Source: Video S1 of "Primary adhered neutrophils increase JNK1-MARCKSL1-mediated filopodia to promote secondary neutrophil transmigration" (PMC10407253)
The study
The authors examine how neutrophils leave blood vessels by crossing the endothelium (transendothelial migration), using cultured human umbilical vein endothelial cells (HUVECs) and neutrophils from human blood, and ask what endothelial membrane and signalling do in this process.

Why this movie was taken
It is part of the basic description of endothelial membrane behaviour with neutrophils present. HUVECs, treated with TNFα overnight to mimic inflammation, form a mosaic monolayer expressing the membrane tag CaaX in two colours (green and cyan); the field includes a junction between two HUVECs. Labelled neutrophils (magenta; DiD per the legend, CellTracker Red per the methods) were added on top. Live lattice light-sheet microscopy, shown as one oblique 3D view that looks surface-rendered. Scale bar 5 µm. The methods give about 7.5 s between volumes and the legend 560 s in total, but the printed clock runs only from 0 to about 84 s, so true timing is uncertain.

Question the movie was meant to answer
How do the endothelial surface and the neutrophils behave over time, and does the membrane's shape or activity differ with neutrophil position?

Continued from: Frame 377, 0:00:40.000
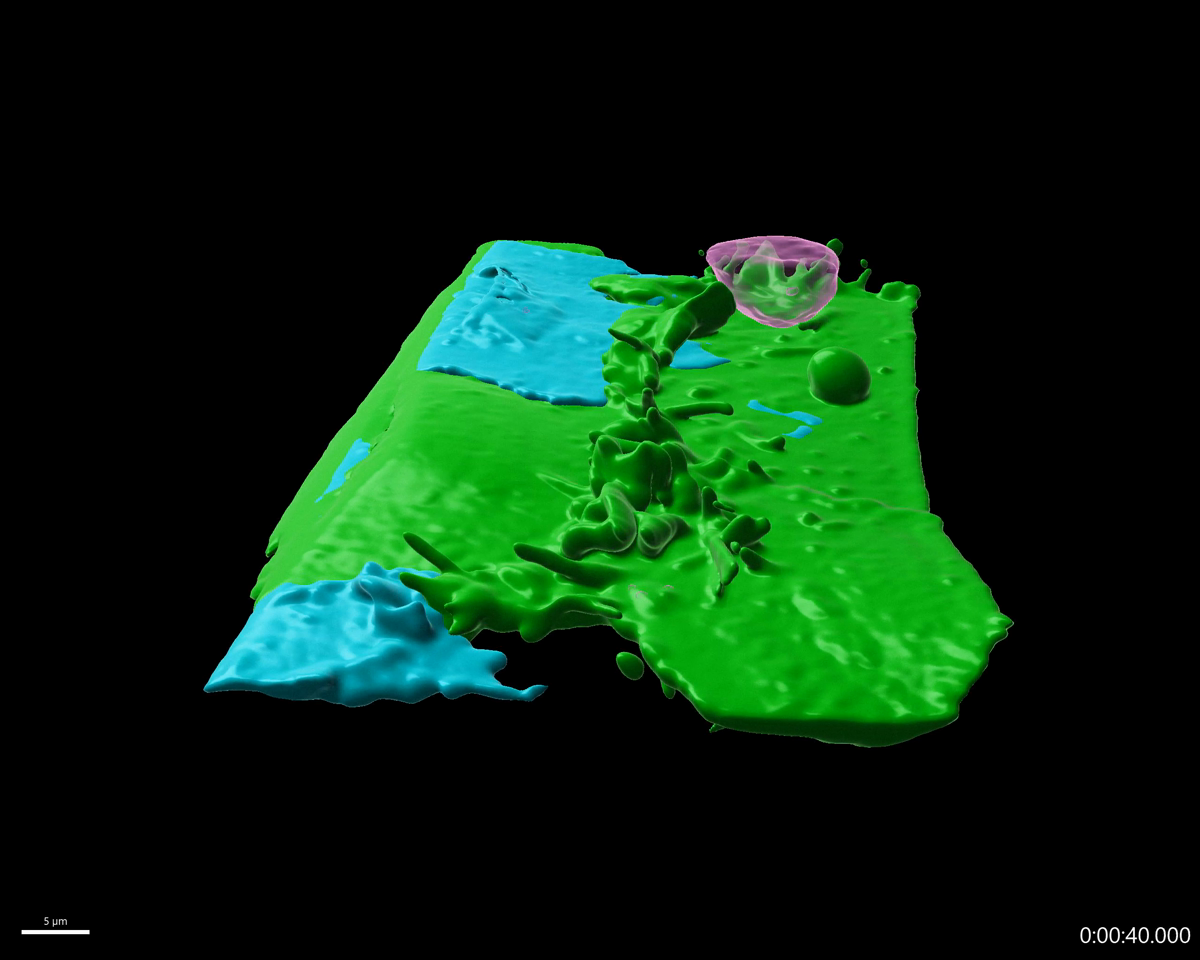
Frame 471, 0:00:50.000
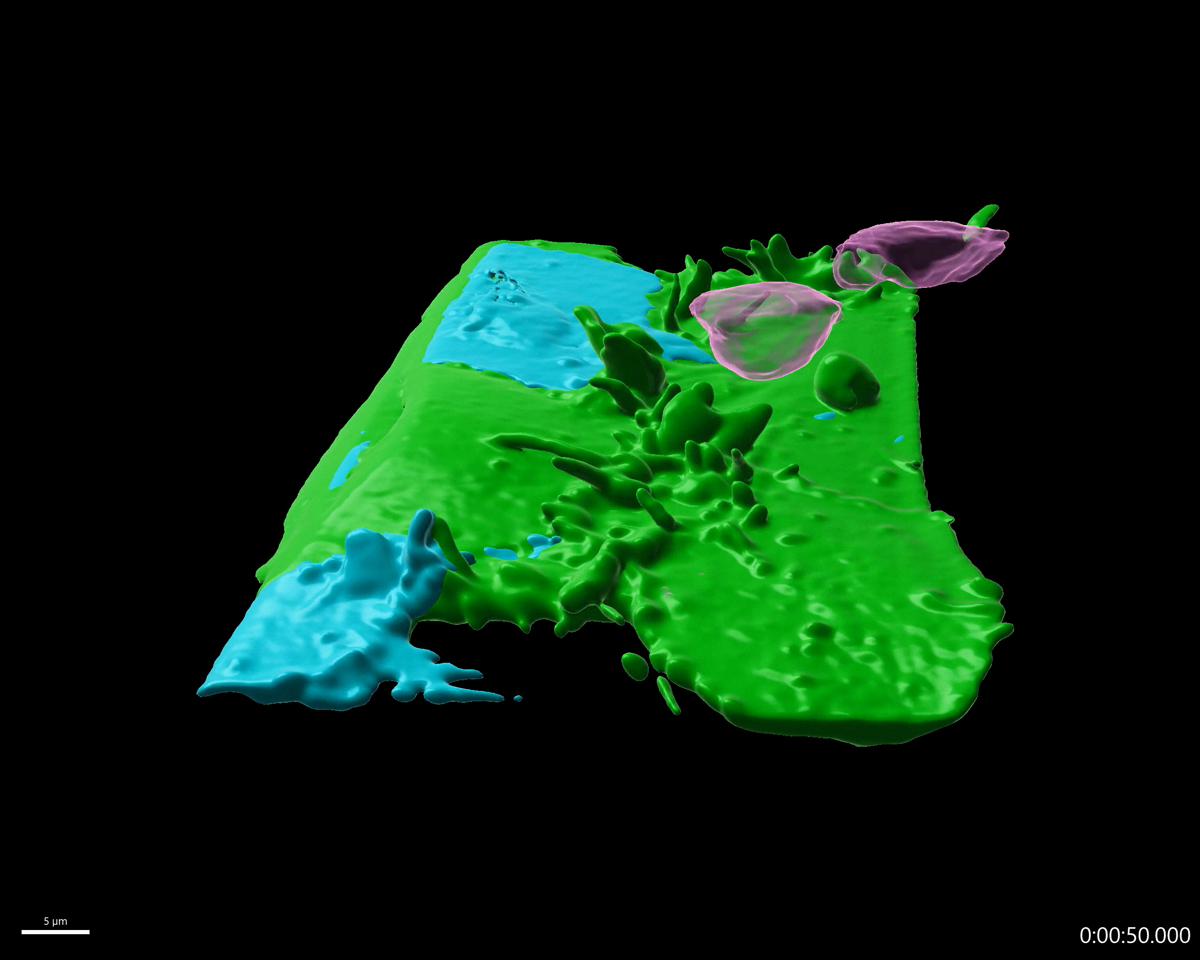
A third neutrophil is probably being carried or rolling over the endothelium, while the second resumes crawling. The newcomer appears at the gap, passes beside the finger belt and over the bleb, and slows near the neighbour's border. Even on the legend's timescale it covers over 20 µm in about half a minute, fast for crawling. It repeats the second cell's route, suggesting shared drift or a common cue. The second neutrophil flattens and spreads over the monolayer's far corner, uncovering a cluster of HUVEC fingers that may have formed beneath it. The bleb ends dented, perhaps pressed by the passing cell or beginning to retract.

The arching sheet withdraws while the second neutrophil is still in place, weakening my idea that it was reaching for it. The belt sinks into low ridges near the gap, then regrows fingers and sheets after the newcomer has passed. Islands of the other-tagged HUVEC emerge there, so that end probably includes a mixed, overlapping junction, not just a same-tag one.

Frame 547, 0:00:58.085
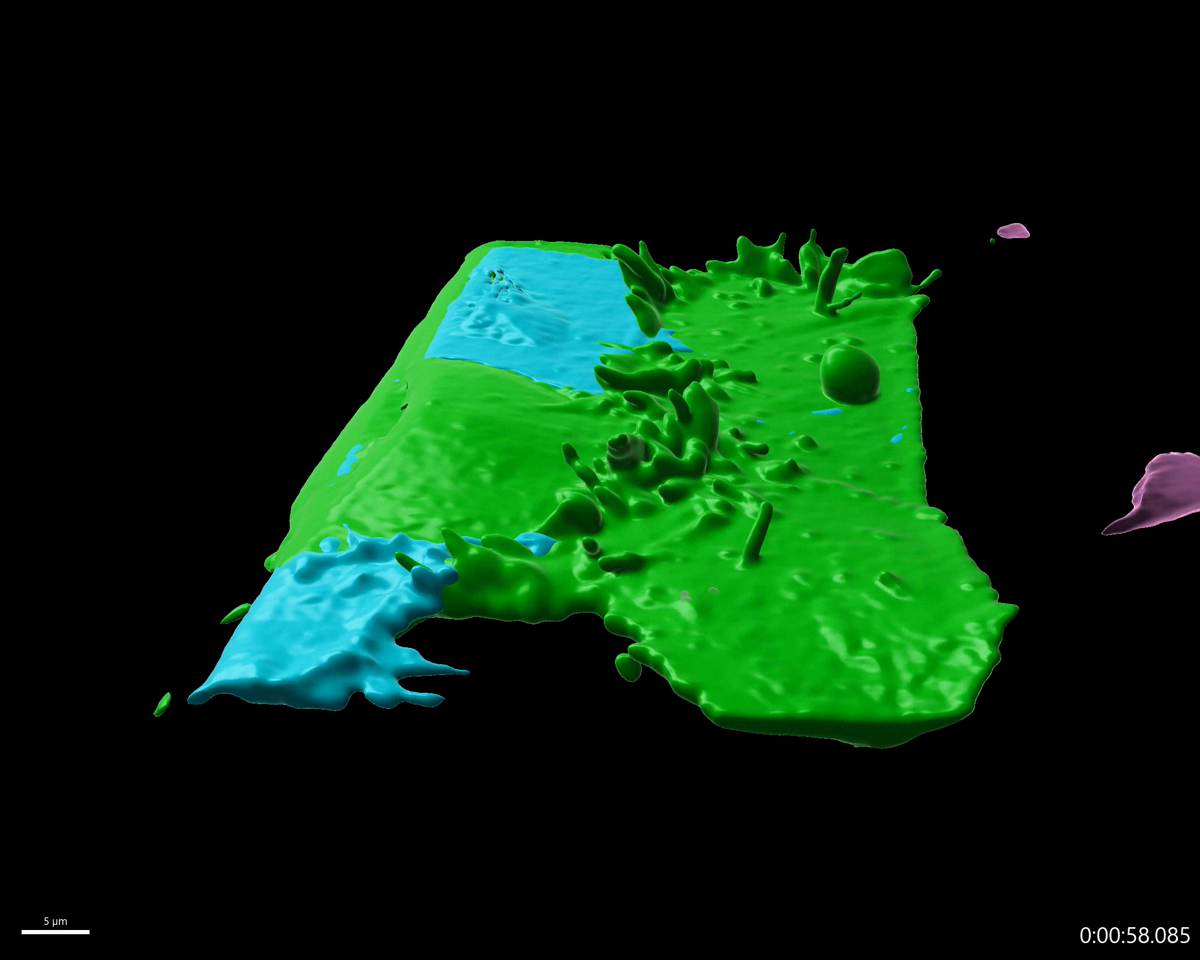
Both neutrophils leave this patch of endothelium without visibly crossing it. The second shrinks away past the far corner; the third moves over the far border, HUVEC fingers showing through its body, then separates from the edge and disappears. A dark space beneath the third before it goes suggests weak attachment or detachment, though it could simply have crawled out of the volume. A neutrophil with a pointed end, perhaps a uropod, then appears beyond the monolayer's side; its identity is unknown.

The HUVEC belt keeps remodelling with no whole neutrophil visibly on it. Near the neighbour, sheets break into fingers and re-form; mid-belt, long fingers lengthen, bend and shorten into lobes, while the differently tagged HUVEC's ruffles subside. This further supports intrinsic junctional activity, although tiny neutrophil-label flecks persist beside the belt. The far border stays ruffled once uncovered, so continued contact is not needed to maintain it. The bleb is round again, so its dent was not the start of retraction.

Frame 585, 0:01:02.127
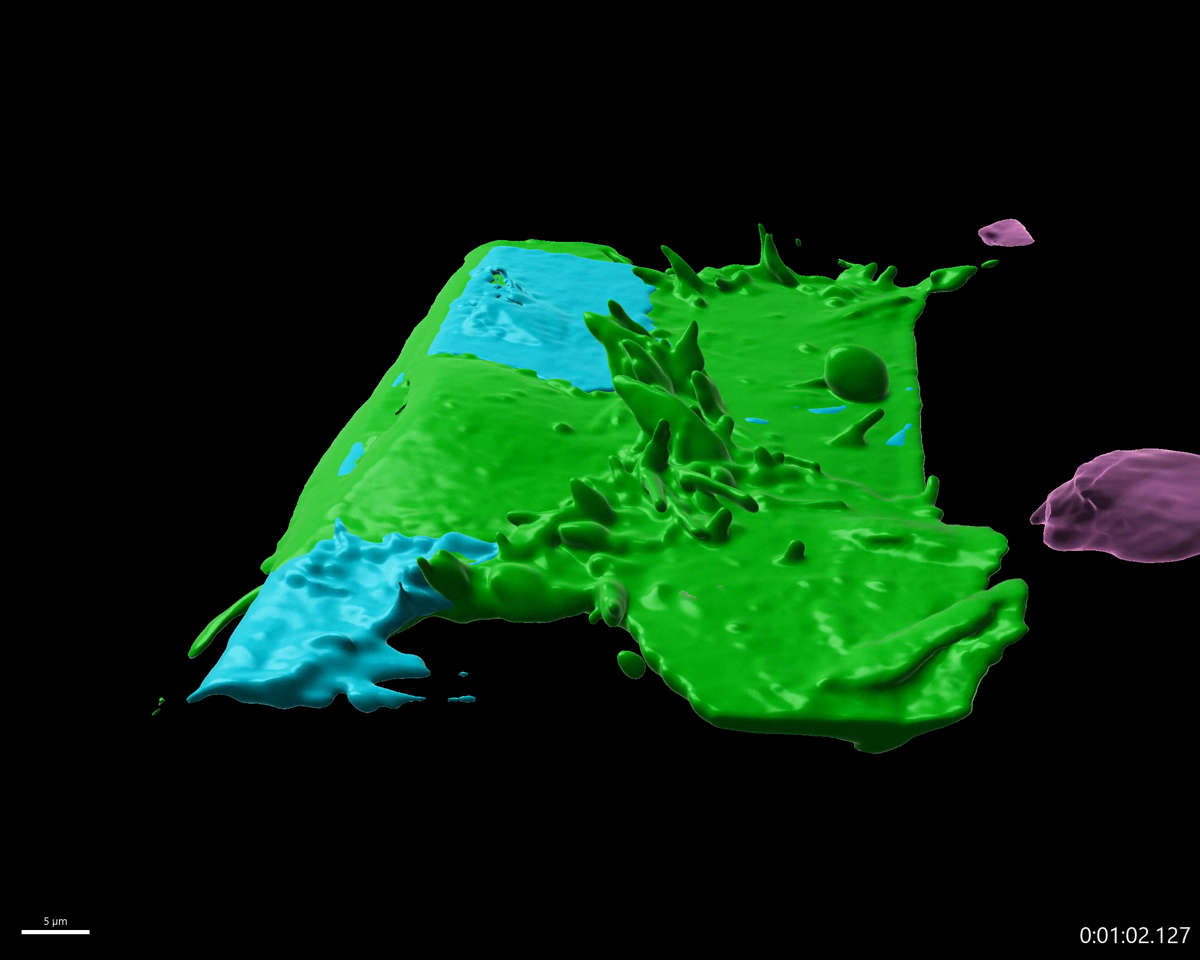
The HUVEC membrane is ruffling strongly with no visible neutrophil on it. The finger belt gathers into a tall, folded wall with cup-like hollows, then opens into separate blades and spikes. This resembles dorsal ruffling, in which actin-driven sheets rise, curl and sometimes close into macropinosomes; no uptake is visible here, so that link is only a guess.

A second site becomes active on the smooth lobe across the belt. A knob forms at its free margin and a fold extends inward to about 15 µm long, probably an edge lamella lifting and folding back. Meanwhile the neutrophil beyond the monolayer's side swells into view, replacing its pointed end with a blunt, lobed front, and its tip advances about 5 µm toward the endothelium. It makes no visible contact with the fold, so a shared cue, contact outside the volume or coincidence are all possible. The fold shows that large ruffles are not confined to the junctional belt.

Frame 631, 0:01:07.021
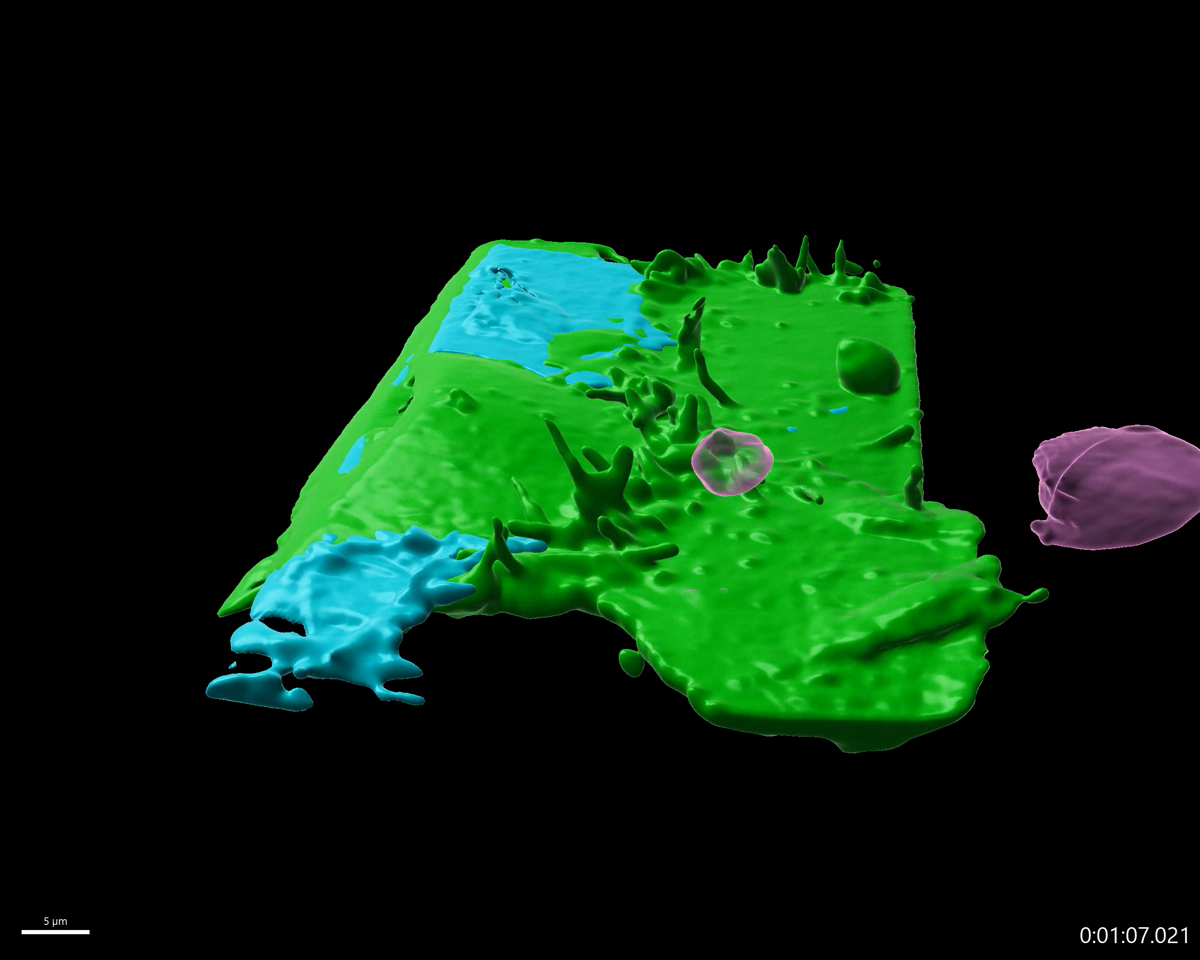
A small neutrophil is probably rolling or drifting over the endothelium and slowing as it reaches the finger belt. About 6 µm across and rounded, as expected of an unspread cell, it appears abruptly on the smooth lobe, covers roughly 9 µm toward the belt, then only about 3 µm in a similar interval. Even on the legend's timescale, the first step is too fast for crawling. The fingers may physically catch it or offer more adhesion receptors, but it shows no spreading or crossing.

The HUVEC wall had already split into narrower fingers before this neutrophil appeared, and new blades had risen nearer the gap, so its arrival did not start that remodelling. At the neighbour's corner, the two HUVECs' overlap is shifting: a patch of the belt cell's tag appears and enlarges within the neighbour's membrane. By the gap, the other-tagged sheet ends perforated, either retracting or thinning below detection. The side neutrophil briefly extends and withdraws a point, suggesting probing.

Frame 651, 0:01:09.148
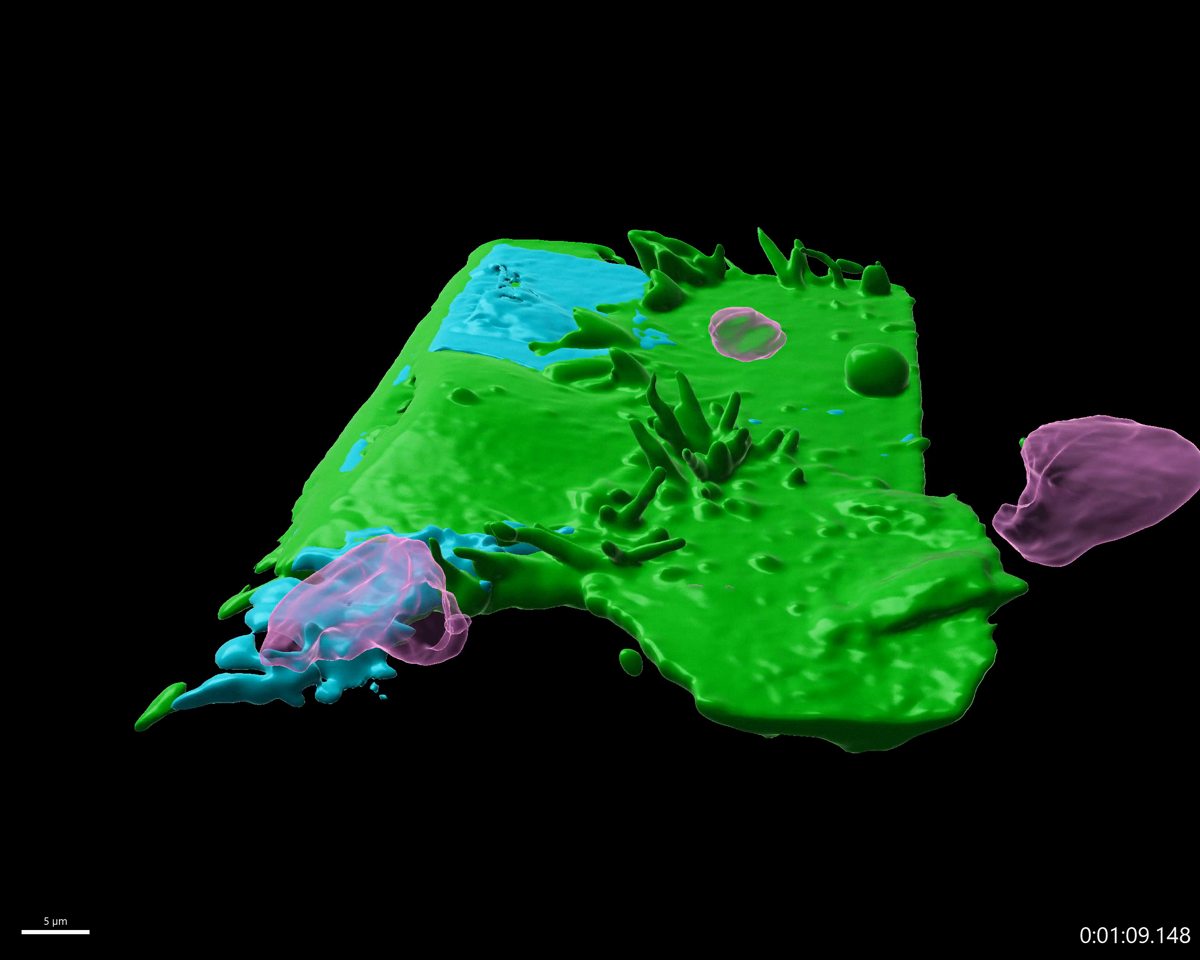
A large neutrophil arrives at the marginal gap and appears to pull itself onto the other-tagged HUVEC. About 15 µm across, it appears abruptly, half of it spanning bare space; it then shifts over the sheet, leaving a narrow loop behind, perhaps a retracting tail or a thinned edge. It could be new or the first cell re-emerging from beneath. The sheet under it extends, then breaks into lobes and fragments, but it was already ragged before contact.

My suggestion that the fingers might catch the small neutrophil looks wrong: it flattens briefly over the belt, passes on roughly 10 µm, and rounds up near the far border, consistent with weak adhesion. A sheet, then a spray of fingers, rises close to the site it left. Contact may have stimulated them, though the neighbour's corner also raises sheets with no visible neutrophil on it. The side neutrophil advances 2–3 µm toward the smooth lobe.

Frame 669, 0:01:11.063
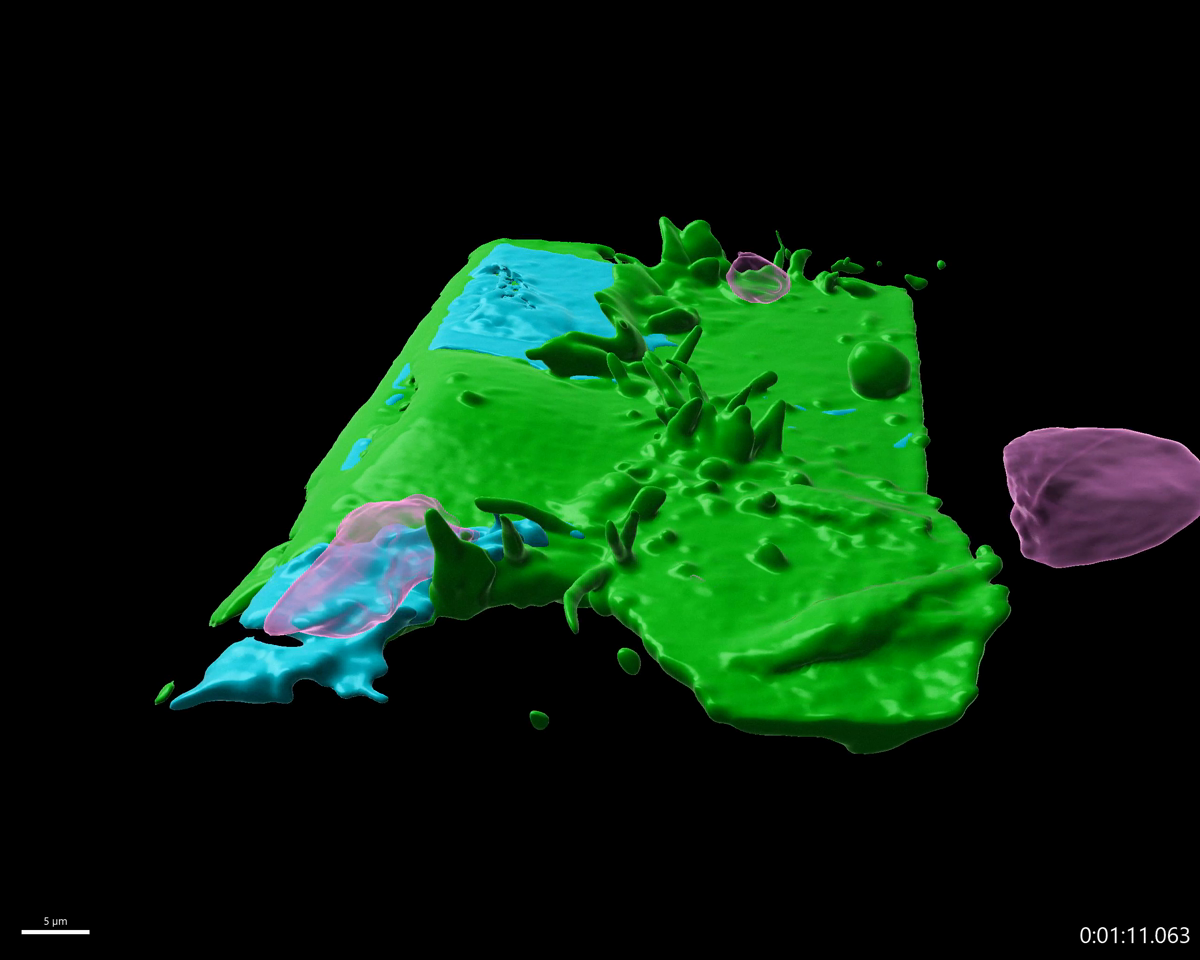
The large neutrophil is pulling itself off the marginal sheet and further onto the endothelium. The narrow loop shrinks and then vanishes, supporting a retracting tail, while the body lengthens inward until its leading end overlies the adjoining HUVEC. No opening or crossing is visible. The other-tagged sheet beneath first becomes continuous again, then splits along the cell's outer edge; its earlier break-up was therefore reversible, or just membrane too thin to detect.

Beside this neutrophil, the belt cell raises a pointed blade, which contact could have stimulated. Yet mid-belt fingers also broaden into sheets, and new fingers rise toward the neighbour's corner, with no neutrophil visibly on them, so local contact cannot explain all the activity.

The small neutrophil slows among the far-border fingers, remaining rounded and probably weakly attached. The side neutrophil withdraws its lobed front about 1 µm, as the facing HUVEC point retracts too. The fold nevertheless persists, making a dependence on the neutrophil's approach less likely.

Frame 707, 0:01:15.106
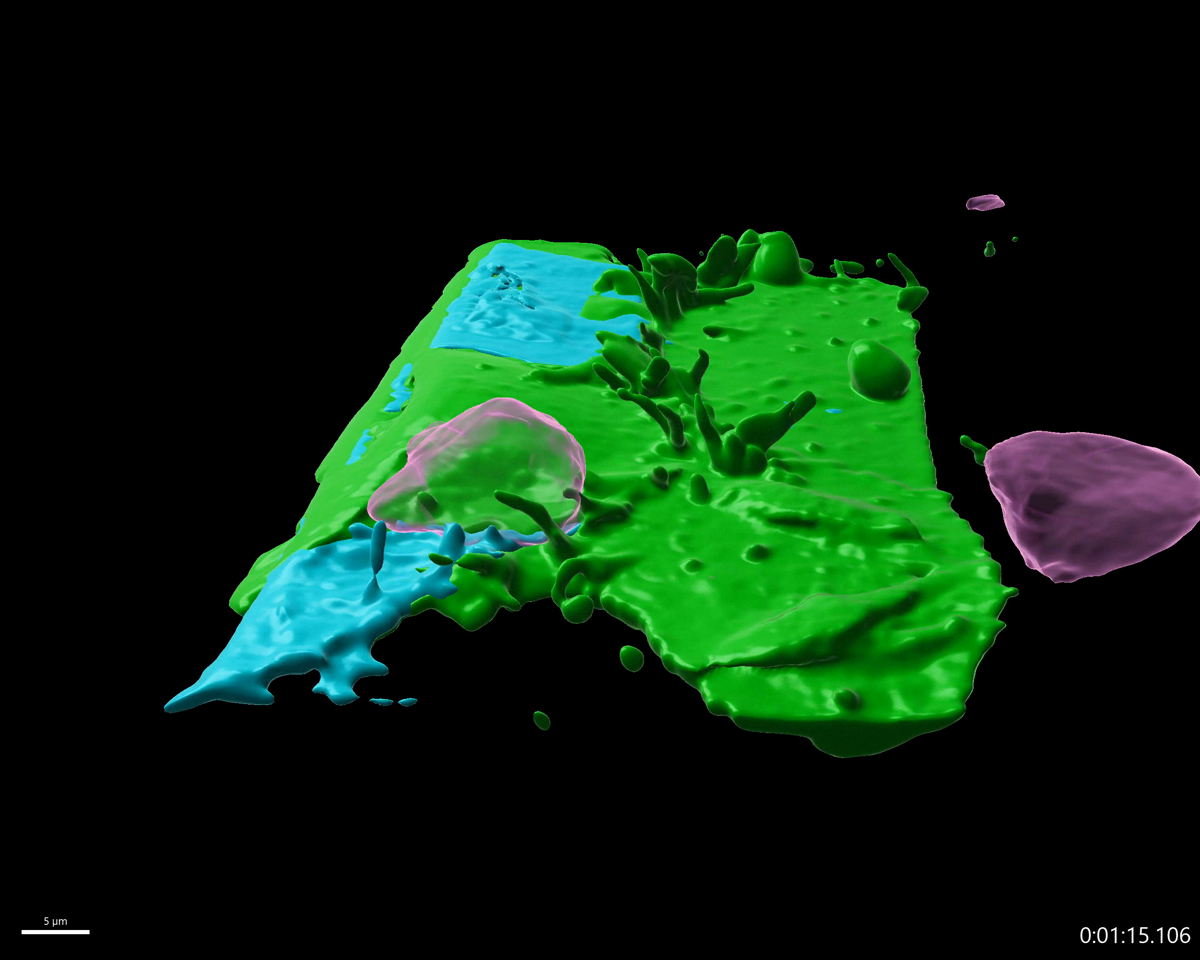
The large neutrophil is crawling from the marginal sheet onto the adjoining HUVEC. Its inner front advances first, its rear narrows to a stub, and the stub is then drawn in, as a retracting uropod would be. The body moves about 10 µm, roughly 20–25 µm/min on the legend's timescale, then slows and broadens to about 16 µm. No pore opens.

Behind it, the other-tagged sheet's split closes and short fingers rise along the vacated path. Contact may have primed them, but that sheet ruffled earlier too. The blade beside the neutrophil collapses into lobes while the cell is still near, weakening my suggestion that contact raised it. The HUVEC beneath shows only shallow relief, although a finger rises at the neutrophil's belt-facing edge.

The small neutrophil passes the far border and leaves, as weak attachment predicts. The neighbour-side ruffles build into a wall, then split apart, without a visible neutrophil on top. The side neutrophil advances again, and a HUVEC-tagged finger of unclear origin lies against its front.

